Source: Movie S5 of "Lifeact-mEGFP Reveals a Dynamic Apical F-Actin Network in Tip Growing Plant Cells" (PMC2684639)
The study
The authors express Lifeact-mEGFP, a fluorescent probe that binds actin, in living tip-growing plant cells (moss protonemata, and lily and tobacco pollen tubes). They film the cells and test whether the probe is suitable for live imaging.

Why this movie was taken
It is part of the tests with Latrunculin B, a drug that depolymerises actin. Lilium formosanum pollen was transformed by particle bombardment with Lifeact-mEGFP under a pollen promoter and grown for about two hours in standard medium. The medium was then replaced with medium containing 2 nM Latrunculin B. The text does not say exactly how long before 0 sec the drug was added. This is a single greyscale panel of one pollen tube, in transmitted-light DIC on a laser scanning confocal microscope. It shows cell shape and cell contents, not the fluorescent probe; a companion movie shows the fluorescence. One frame every 3 s, 246 s in total, with a clock printed in the frames. Scale bar 10 µm.

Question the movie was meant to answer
What happens, if anything, to the tube's growth, its shape and the movement of its contents during exposure to a low dose of Latrunculin B?

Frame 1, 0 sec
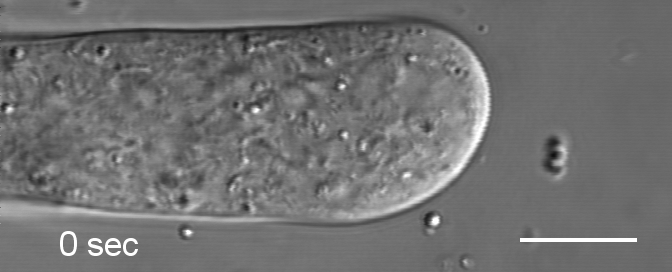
This is the growing end of a lily pollen tube, a single cell that normally elongates only at its dome. Secretory vesicles there deliver membrane and pectin, and turgor stretches the soft new wall while the flanks stiffen into a cylinder. In healthy lily tubes, myosins carry organelles forward along actin cables near the cortex and back through the centre, the "reverse fountain". A dense actin fringe just behind the apex is thought to help focus secretion and keep large organelles out of a vesicle-rich clear zone. Latrunculin B binds actin monomers and so shifts filaments toward disassembly. A dose of 2 nM may erode the most dynamic actin, probably the fringe, before the long cables, so growth and streaming could respond differently.

The cell is intact and full of granular cytoplasm, with a smooth, rounded apex. The tube widens from about 14 µm in the shank to about 17 µm behind the dome, so expansion may already be less tightly focused. A smoother apical patch hints at a clear zone, yet some granules lie within 2–5 µm of the tip, so organelle exclusion looks incomplete. Drug exposure has already begun, and without an untreated frame I can't assign either feature to it. One still also can't show whether the tube is growing or streaming.

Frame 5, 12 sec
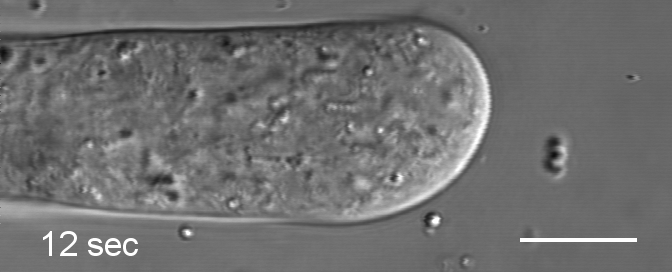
The tube has uncoupled growth from internal transport: its contents keep moving, but its apex does not measurably advance. Healthy lily tubes typically extend about 0.1–0.3 µm/s, so 12 s should add over 1 µm. Here the dome holds its shape and position to within roughly 0.1 µm against debris outside the cell. That is slow even for a lull in oscillating growth, though 12 s may cover less than one cycle.

Organelles rearrange every 3 s, too much to follow most of them. One granule behind the dome appears to travel about 2 µm tipward, fastest at first, while a dark pair by the flank creeps about 1 µm back. Directed movement suggests that myosins still have some working actin cables. An orderly reverse fountain isn't evident.

Granules also come within 1–2 µm of the apical wall, strengthening the case for incomplete exclusion. A weakened fringe could explain both this and poor vesicle delivery, but DIC cannot show the actin.

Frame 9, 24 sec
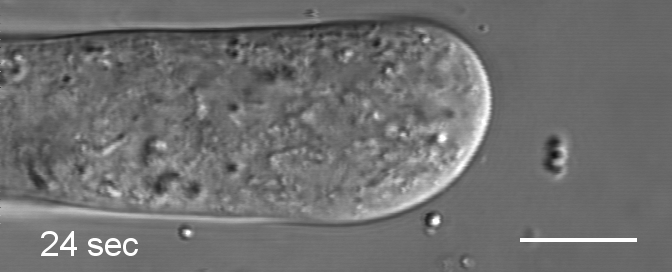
Elongation remains stalled while the cytoplasm stays active. The apex has now held its place and curvature for 24 s, when even 0.1 µm/s would have added about 2.4 µm. A growth lull is therefore less likely, though lily growth cycles can last longer than this.

Transport is patchy. A granule near one flank creeps steadily tipward, about 1.8 µm in 12 s, while a pale body near the opposite flank drifts inward about 3 µm in 9 s. Meanwhile, two dark granules mid-tube wander forward and back about 1 µm with little net progress, and the dark pair by the flank has nearly stopped. Myosins probably still pull some cargo along surviving cables, while other organelles jostle without sustained runs. The trackable ones are slower than the roughly 1 µm/s or more reported for healthy streaming, but 3 s sampling would miss fast runs.

Organelles still occupy the last 3–4 µm behind the apex, so exclusion has not recovered. Stalled vesicle delivery remains a plausible cause of the growth arrest, but isn't visible here.

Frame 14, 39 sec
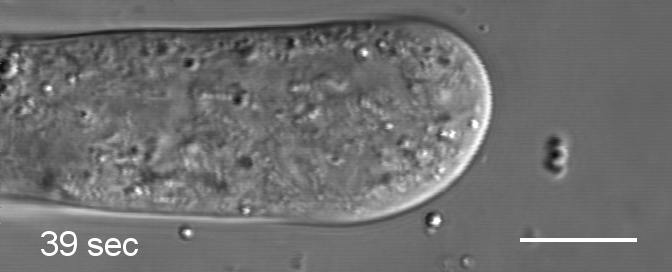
The growth arrest now spans about one full cycle of an oscillating lily tube (roughly 20–60 s in other work), so a normal lull is an increasingly poor explanation. The apex has not measurably advanced in 39 s, and the wall dome keeps its curvature.

Transport still carries cargo, though unevenly. A dark granule about 3 µm inside one flank runs shankward, covering roughly 2.5–3 µm from 30 to 39 s, while the two dark mid-tube granules shift only about 1 µm. That steady run is more than jostling, so myosins probably retain usable cables, although rearward travel so far off-centre fits an orderly reverse fountain poorly. A beaded row along the tube's axis persists mid-tube from 24 to 33 s, then fades; it may be organelles sharing a track, or moving particles recorded repeatedly during scanning.

At the tip, a bright granule comes to lie about 1 µm from the apical wall by 36–39 s, so organelles still enter the normal clear zone. This fits a weakened fringe, unseen here.

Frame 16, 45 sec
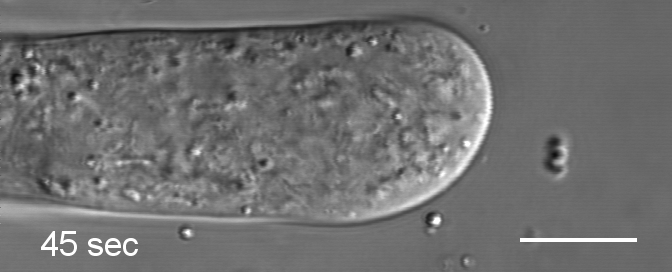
The pollen tube still runs coordinated transport in its shank even though growth stays stalled, with no measurable apical advance by 45 s. About 12–17 µm shankward of the mid-tube granules, near one flank, at least three organelles travel tipward together. A large dark body and a neighbouring granule cover about 1–1.8 µm in 6 s, while a third granule barely moves and then jumps nearly 2 µm in 3 s. Their shared direction suggests that part of the fountain's forward lane survives. The fluorescence companion of this same tube shows an actin cable along that flank at 45–48 s, a plausible track.

Nearer the tip, order weakens. One dark mid-tube granule runs about 1.6 µm tipward by 42 s and then stops, while its neighbour slips slightly back. The bright apical granule slides about 1.8 µm along the dome and inward, so it is not stuck to the wall. Myosins probably keep usable cables in the shank while subapical actin is less organised. DIC cannot show this, but the companion shows no subapical actin collar at this time.

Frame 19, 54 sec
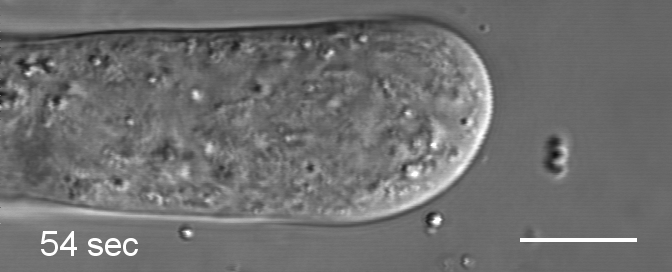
The tube keeps tipward transport going through its shank while growth stays stalled: the apex still hasn't measurably advanced by 54 s. Between the axis and one flank, a dark granule advances steadily, about 2.2 µm in 9 s, with a thin strand behind it. A bright granule further back follows at a similar 0.25 µm/s or so. This shared, even pace suggests myosin-driven transport along an aligned actin bundle or passive carriage in the same cytoplasmic flow. The strand could be a cytoplasmic strand or a tubular organelle.

Transport directions don't sort neatly into a reverse fountain. Close to the flank behind the dome, two neighbouring granules retreat about 2 µm, where forward movement would be expected, although an off-centre optical plane could blur the lanes. In the shank, a beaded rod shifts about 0.8 µm tipward intact before fading, which favours an elongated organelle or linked row. It lies about 13 µm behind the earlier mid-tube row, so that row could still be a particle recorded repeatedly during scanning.

Another dark granule reaches about 2.3 µm from the apical wall, so organelle exclusion remains incomplete.

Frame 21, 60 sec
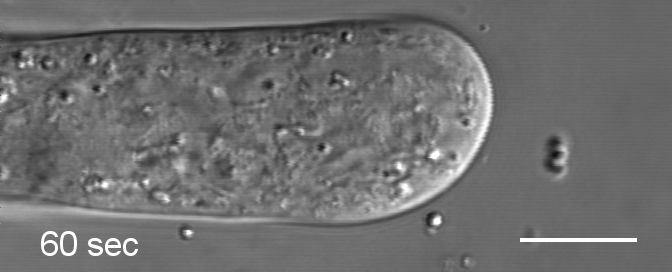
The tube sustains two opposing transport streams side by side while growth stays arrested; the apex still shows no measurable advance at 60 s. Along one flank behind the dome, three granules retreat by about 0.7, 1.3 and 2.9 µm in 6 s. A few micrometres inward, the dark granule with the trailing strand keeps going tipward but slows (about 0.8 µm), and organelles in the shank also advance. My last note undersold this order: directions do sort locally, but opposite to a reverse fountain. Myosins probably still use aligned cables here, perhaps reoriented by the drug, though return flow or an off-centre optical plane could also explain it.

On the other side of the axis, a dark granule moves steadily about 2 µm inward and slightly tipward, crossing between lanes.

Two dark granules near the apical wall barely move, so transport appears weakest there. They show that organelles can linger in the normally clear zone, consistent with a weakened fringe.

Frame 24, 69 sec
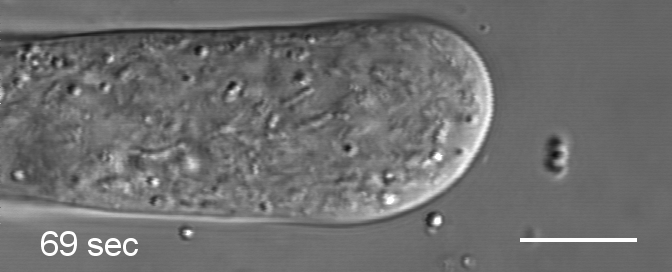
The tube keeps an active return stream along its flank while elongation stays nearly arrested; the apex has crept only about 0.1–0.2 µm since 0 s. Three organelles behind the dome run shankward along this flank. Two cover about 2–3 µm in 9 s, and the third, matched by its position between frames, covers roughly 6 µm, peaking near 1 µm/s. That rate approaches healthy streaming, so my earlier description of trackable movement as slow no longer holds for every organelle. Myosins probably still have usable tracks, but the fluorescence companion shows only sparse, short-lived filaments in this plane, so a fast run need not mean a long, stable cable.

Nearer the axis, a dark granule travels steadily tipward at about 0.25 µm/s, and slender, probably tubular organelles advance alongside. By the opposite flank, a bright granule slips back about 1.7 µm from the dome. Rearward edges and a forward core strengthen the case for a locally inverted fountain, although the optical plane could still mislead.

Two dark granules linger 2–3 µm from the apical wall, so subapical exclusion remains incomplete.

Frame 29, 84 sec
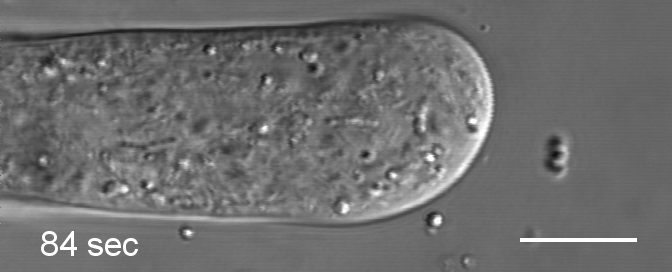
The tube's return stream passes from one flank to the other while elongation stays nearly arrested: the apex has crept only about 0.15–0.2 µm by 84 s. That outlasts a typical 20–60 s growth cycle. Along the flank gaining the stream, a bright granule retreats about 4 µm in 15 s. Along the other flank, which carried the faster return runs until 69 s, one small granule still retreats nearly 3 µm, but its neighbours hold still or move tipward. The inverted fountain therefore no longer holds on both sides, as though tracks or local flow are being rearranged.

Forward transport near the axis is stop-and-go: a large granule runs about 2 µm by 75 s and then nearly halts, just as the dark granule near the axis, paused until then, moves over 1 µm. These staggered runs argue against simple carriage in uniform flow and probably reflect myosins gaining and losing tracks. Two slender organelles drift about 2 µm tipward. One turns parallel to the axis, perhaps following an actin bundle; the other fades, probably leaving the focal plane.

A granule lingers within 2 µm of the apical wall, so exclusion has not recovered.

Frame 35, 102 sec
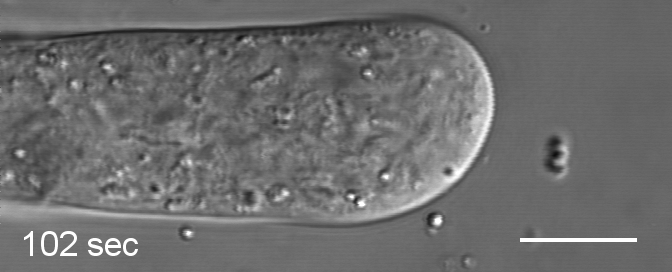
The tube now circulates its contents in a one-way loop: tipward near the axis and along one flank, round the inner dome, and shankward along the opposite flank. Elongation stays nearly arrested, with the apex only about 0.2 µm ahead of its 0 s position by 102 s. One granule, apparently the one lingering beside the apical wall, slides about 5 µm around the inner dome toward the return flank in 18 s. Further back, a large granule retreats about 8 µm along that flank, nearing 0.8 µm/s before slowing to about 0.3 µm/s, and smaller ones follow.

Between the axis and the opposite flank, another granule advances nearly 5 µm tipward, while the bright axial one stalls after about 1 µm. With only one flank moving rearward, this is no longer an inverted fountain. Myosins on local tracks, cytoplasmic flow or both could drive the loop; the fluorescence companion shows short filaments beside the return lane, and they change between frames.

Granules become sparser near the apex than earlier. The stream may be sweeping them out, or they may have left focus; without renewed growth, this doesn't show that the fringe has recovered.

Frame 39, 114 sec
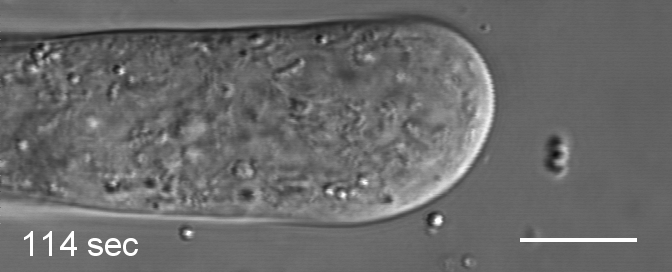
The tube keeps turning over its cytoplasm while barely elongating; the apex has crept only about 0.2 µm since 0 s. The dark granule from the dome completes the route I described, sliding nearly 6 µm in 12 s from beside the apical wall to the flank. It peaks near 0.8 µm/s and slows as it joins the lane, where a bright cluster ahead retreats only about 1.6 µm.

A large granule in that lane runs shankward about 3.6 µm by 108 s, veers inward toward the axis, then halts and edges slightly tipward. This looks like cargo leaving the rearward stream, perhaps as its myosins switch cables, though a change in local flow would look similar.

Nearer the axis, a dark granule with a fine oblique strand behind it advances about 2.5 µm tipward, and a rod-shaped organelle about 2 µm. The forward core and one rearward edge therefore persist, while the opposite flank still drifts tipward. Large granules remain sparse at the apex, but small ones still lie within 2 µm of the wall, so clearing is only partial.

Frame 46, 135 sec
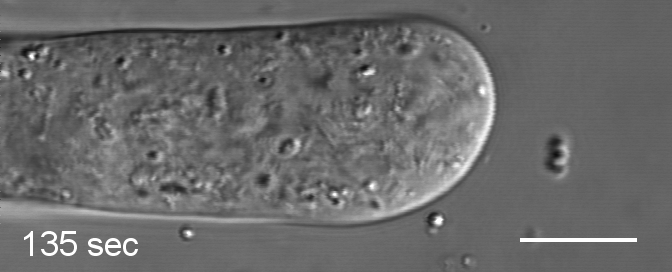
The tube is still recirculating organelles with hardly any growth, but its lanes are shifting; the apex has crept only about 0.25 µm since 0 s. A large round organelle, probably the one that left the flank's rearward lane, now travels about 3.8 µm tipward and nearly 2 µm inward in 21 s. That completes a U-turn into the forward stream. A darker neighbour follows more slowly.

The return stream just behind the dome has nearly stalled. The granule that came from the apex now retreats only about 1 µm, and the bright cluster ahead of it less. By the opposite flank, a dark granule creeps about 2 µm tipward, mostly after 120 s, and other organelles there move forward too, so that flank stays in the forward stream. The one-way loop is losing its return arm. Myosins may be switching cables as actin is remodelled, though local flow or granules crossing focal planes could contribute.

Near the axis, a large body sharpens into focus and edges tipward. A bright granule lies within 1 µm of the apical wall by 135 s, so exclusion remains incomplete.

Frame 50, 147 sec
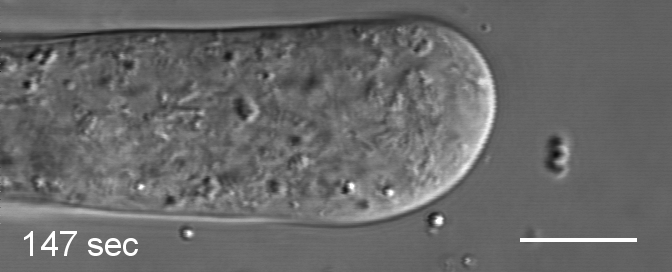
The tube is shifting toward tipward transport across most of this plane while still hardly elongating; the apex has crept only about 0.25 µm since 0 s. The flank lane that carried the return stream has reversed: two bright granules behind the dome edge about 1.3 µm tipward, and a dark body further back in that lane advances roughly 3 µm in 12 s. The large axial body runs tipward too, about 2.5 µm, slowing after 141 s. The organelle that made the U-turn gains under 1 µm, drifts about 1 µm back toward the flank and loses focus. Probably myosins are taking different cables or local flow has turned; return traffic may now run outside the focal plane.

The bright granule at the apical wall fades. Slender organelles crowd a band roughly 4–8 µm behind a smoother apex, so exclusion looks better than in my last note. Without renewed growth, or a view of the actin, this doesn't establish fringe recovery.

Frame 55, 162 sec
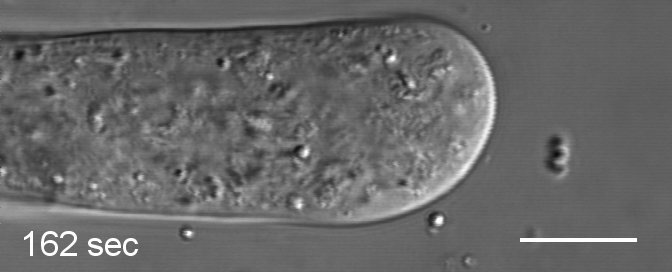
The tube's brief tipward shift breaks up and growth does not resume: the apex has crept under 0.3 µm since 0 s. Along the flank lane that had reversed, one granule runs about 2 µm tipward by 156 s, then halts. Two others ahead of it move about 1 µm tipward and over 1 µm inward before the runs end; one then fades and the other edges back toward the flank. Along the opposite flank, organelles that had been moving tipward now drift shankward, several by about 1.5–2.5 µm. The two lanes have briefly exchanged directions, so neither flank holds a fixed polarity; cables or local flow may be rearranging.

Nearer the axis, the large body gains only about 1 µm and blurs, probably leaving focus. A neighbouring granule sharpens but barely advances, trailing a roughly 1 µm strand aligned with the tube. Myosins may be losing tracks or pausing on them.

At the tip, small granules still lie within 1–2 µm of the wall, so exclusion remains partial.

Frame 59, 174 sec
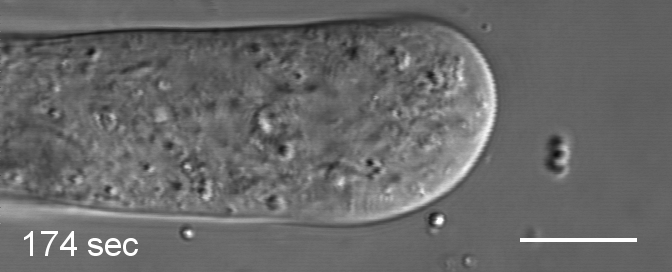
The tube resumes rearward transport along the flank lane that had reversed, while elongation stays nearly arrested: its apex has crept about 0.3 µm since 0 s. The wall of the dome's shoulders has also moved outward by a similar amount while the shank has not widened, so the end is swelling slightly rather than growing as a focused tip. A granule in this lane retreats about 2 µm, fastest at roughly 0.4 µm/s between 165 and 168 s, then halts by 171 s. The strand-trailing granule nearer the axis, almost still before, also slips back about 1.4 µm.

Along the opposite flank, organelles diverge. One granule runs about 2.7 µm tipward and 1 µm outward, while another, several micrometres further back, retreats about 2 µm. Neighbours separating within one lane fit a single bulk flow poorly; myosins are probably using short or differently oriented actin tracks, though the granules may lie at slightly different depths.

Nearer the apex on that side, an organelle cluster advances about 2 µm, bringing its front within about 2.5 µm of the wall. The partial clearing I described is therefore not being held, which fits the missing actin collar in the fluorescence companion.

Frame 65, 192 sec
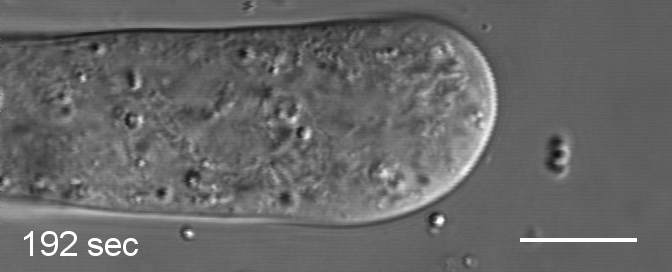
The tube still moves cargo organelle by organelle, and growth does not restart: the apex has crept only about 0.35 µm since 0 s. Behind the dome, a bright cluster advances steadily about 4 µm tipward in 18 s, while a dark pair ahead of it gains about 1.6 µm, mostly by 180 s, and stalls. The cluster closes on the pair, which argues against simple shared flow and suggests that myosins keep some cargo moving while other organelles lose their tracks. Across the axis, a dark granule nearly holds still, then retreats about 1.5 µm after 186 s, so directions remain mixed.

In the shank, a slender organelle comes into focus by about 183–186 s, lying obliquely at roughly 45° to the tube, and appears to steepen somewhat by 192 s with little net travel. It may be tethered at one end, pulled by motors or turned by shear between streams, though a second granule beside it and changing focus could mimic part of the turn.

Near the tip, the organelle cluster on the dark granule's side shifts about 2 µm toward the flank rather than clearing away, and small granules lie about 1.5 µm from the apical wall, so exclusion remains incomplete.

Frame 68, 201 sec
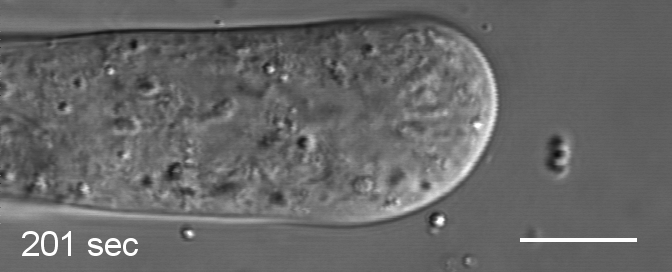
The tube's shank again runs opposite streams along its two flanks, a one-way circulation rather than a fountain, while elongation stays nearly arrested: the apex has crept under 0.4 µm since 0 s. Along one flank of the shank, two granules move tipward about 3.3 and 2.4 µm in 9 s. Another pair in that lane, further toward the tip, jumps over 1 µm between 195 and 198 s, then halts. Along the opposite flank, a large dark body and its neighbour retreat together about 1.5 µm. Further forward on that side, the bright cluster, apparently the one that had been advancing, backs up nearly 2 µm while the dark granule ahead stays put. Myosins probably still work on local cables of mixed polarity, with some shared flow.

Between the streams, the slender organelle settles back to roughly 40° from the tube axis without travelling. Opposing flank flow would turn it this way, but motors, a tether or a change of focus remain possible.

A bright granule sits within 1.5 µm of the apical wall, so exclusion is still incomplete.

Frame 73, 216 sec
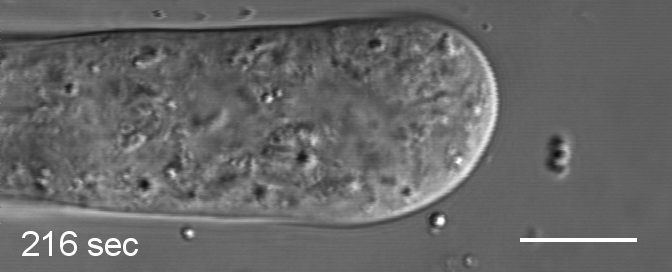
The tube's one-way circulation fades within this interval, and growth does not resume: the apex stays under 0.4 µm ahead of its 0 s position. The return stream moves as a brief pulse. Between 204 and 207 s the bright apical granule slides nearly 2 µm along the inner dome, a dark granule near the flank retreats about 1.4 µm, and a cluster further back slips over 1 µm. The dark granule then nearly halts, while the apical one creeps on. Such synchrony suggests shared flow or a common actin track.

In the opposite lane, a bright pair advances about 1 µm by 210 s, abruptly reverses about 1.6 µm, then veers a similar distance toward the axis. A dark granule ahead hardly moves, so the pair probably switched cables or met a local eddy. The circulation I described was therefore transient.

A dark granule appears within about 2 µm of the wall at the dome's shoulder by 213 s, so organelle exclusion remains incomplete.

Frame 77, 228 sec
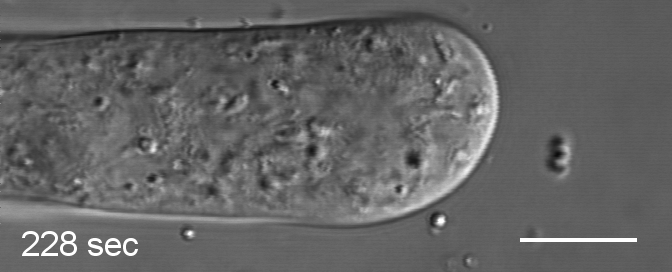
The tube keeps hauling organelles through its shank while transport near the dome almost stops, and growth does not restart: the apex has crept only about 0.4 µm since 0 s. Two granules near one flank of the shank first edge tipward by 219 s, then reverse together. The bright one retreats about 2 µm by 228 s; its darker neighbour covers most of its similar retreat by 222 s, then slows. Unequal pacing suggests separate myosin-driven runs, although local flow may contribute.

Nearer the axis, a large body drifts about 1.4 µm tipward and a similar distance sideways, sharpening steadily. It is therefore probably also moving through depth, where transport lanes could be missed. Toward the opposite flank, a dark granule advances about 2.5 µm in two steps.

Behind the dome, dark granules near each flank shift only about 0.5 µm. Another comes into focus roughly 5 µm from the wall, and a bright granule stays within 2 µm of it, so exclusion remains incomplete.

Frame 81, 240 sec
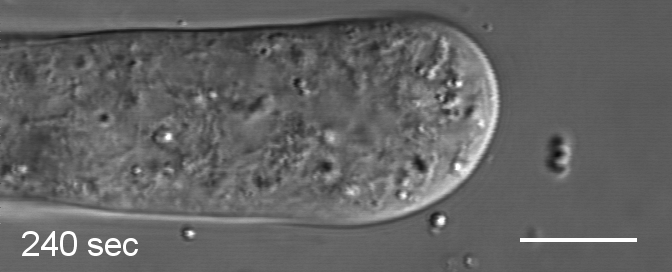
The tube sends a coordinated pulse of tipward transport through its shank, then lets it fade, while elongation stays nearly arrested: the apex has crept only about 0.4 µm since 0 s. A dark rod-shaped body and a paired granule several micrometres away move almost in step, each gaining about 1.5 µm by 234 s and roughly 0.4 µm more by 237 s before stalling. Across the axis, the large body and two granules, apparently those that had been retreating, also advance by 234 s, then slow.

Such close timing suggests one moving cytoplasmic stream, probably driven by myosins hauling organelles on neighbouring cables, so I put too much weight on separate runs in my last note. Not everything follows: the dark granule behind the dome barely shifts.

At the tip, granules become conspicuous 2–4 µm from the wall, and two bright ones lie closer, one creeping about 1 µm along the dome. Whether the pulse brought them or they came into focus is unclear, but organelle exclusion remains incomplete.

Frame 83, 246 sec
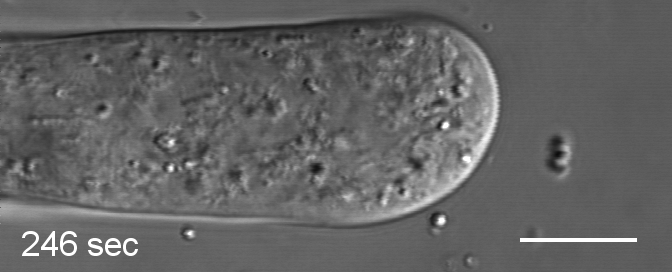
The tube again runs opposing transport along its two flanks as the movie ends. Along one flank of the shank, a dark granule advances about 2 µm tipward in 6 s. Along the opposite flank, a dark cluster retreats a similar distance, and another dark granule nearer the dome slips back about 0.8 µm, slowing. The large body from the last pulse only drifts about 0.5 µm sideways. Myosins probably still work on local cables, with some shared flow.

At the tip, a bright granule holds still until 243 s, then slides about 1.1 µm along the dome toward the apex, staying within 2 µm of the wall. Exclusion remains incomplete.

The apex has crept only about 0.5 µm in 246 s, when even 0.1 µm/s would have added about 25 µm. The dome's shoulders also moved outward by about 0.3–0.5 µm, more than forward creep alone predicts, while the shank kept its width. Turgor is therefore probably still stretching soft wall across the whole dome. Near-arrest with surviving transport fits early loss of the fringe, and the fluorescence companion shows no subapical collar. Without an untreated baseline, the drug's causal role isn't proven; the tube could already have stopped growing.

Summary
A lily pollen tube elongates when actin-dependent transport brings wall material to its dome and turgor stretches the soft wall there. Here the tube almost stopped elongating while its organelles kept moving. Its apex crept steadily by roughly 0.5 µm relative to distant debris between 0 and 246 s (about 0.002 µm/s). An untreated lily tube filmed for the same study grew at about 0.24 µm/s, roughly a hundred times faster. The dome also swelled slightly.

Transport stayed active but kept changing its layout. Organelles moved forward near the axis and rearward mainly along one flank at 54–69 s. The return stream then passed to the other flank, giving a one-way loop at 84–114 s. It stalled by 135 s, and tipward movement briefly prevailed by 147 s. By 162 s the first flank had turned rearward. Later came another one-way circulation (201 s), a tipward pulse (about 228–234 s) and opposing flank streams (246 s). Organelles entered the normally clear apical zone, thinned out there at about 96–160 s, then returned.

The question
The movie answers most of this, except for cause. During exposure, elongation is nearly arrested, where even slow normal growth would add about 25 µm. The dome stays smooth and rounded but widens by about 0.3–0.6 µm, while the shank keeps its width. Contents move throughout, with runs near 1 µm/s around 69 s and directed runs still present at 246 s, but without a stable reverse fountain. Growth is therefore affected more than transport, as reported for low Latrunculin B doses in other work (PMC4844360). The fluorescence companion, recorded in step from this tube, shows actin signal lining the apex, no collar 5–10 µm behind it, and only sparse, short-lived filaments inside. The untreated tube has that collar, a dim apex and long cables. This fits loss of the fringe, but neither movie has pre-drug frames or washout, so it isn't proven that the drug stopped this tube.

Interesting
First, the wall creeps outward across the whole dome. By about 240 s the shoulders had moved 0.3–0.5 µm outward, more than forward creep alone predicts. Turgor may still stretch wall that is no longer supplied in a focused way. I am confident of the creep and fairly confident of the swelling. Pectin and secretion markers would test the cause.

Second, the flank streams exchange directions (54–162 s), and separated organelles surge together (228–234 s). Cables may be reorganising, or bulk flow may turn. I am confident of the changes in this plane, but not of their cause. Fast volumetric imaging of actin and organelles, with inert tracer beads and a myosin inhibitor, could separate these.

Third, the apex partly clears for about a minute (96–160 s) without any pickup in growth. The loop may sweep organelles out, or they may leave focus. I am confident of the thinning in this plane. Imaging the full depth, with organelle and vesicle markers, would show whether a vesicle-rich clear zone had re-formed.

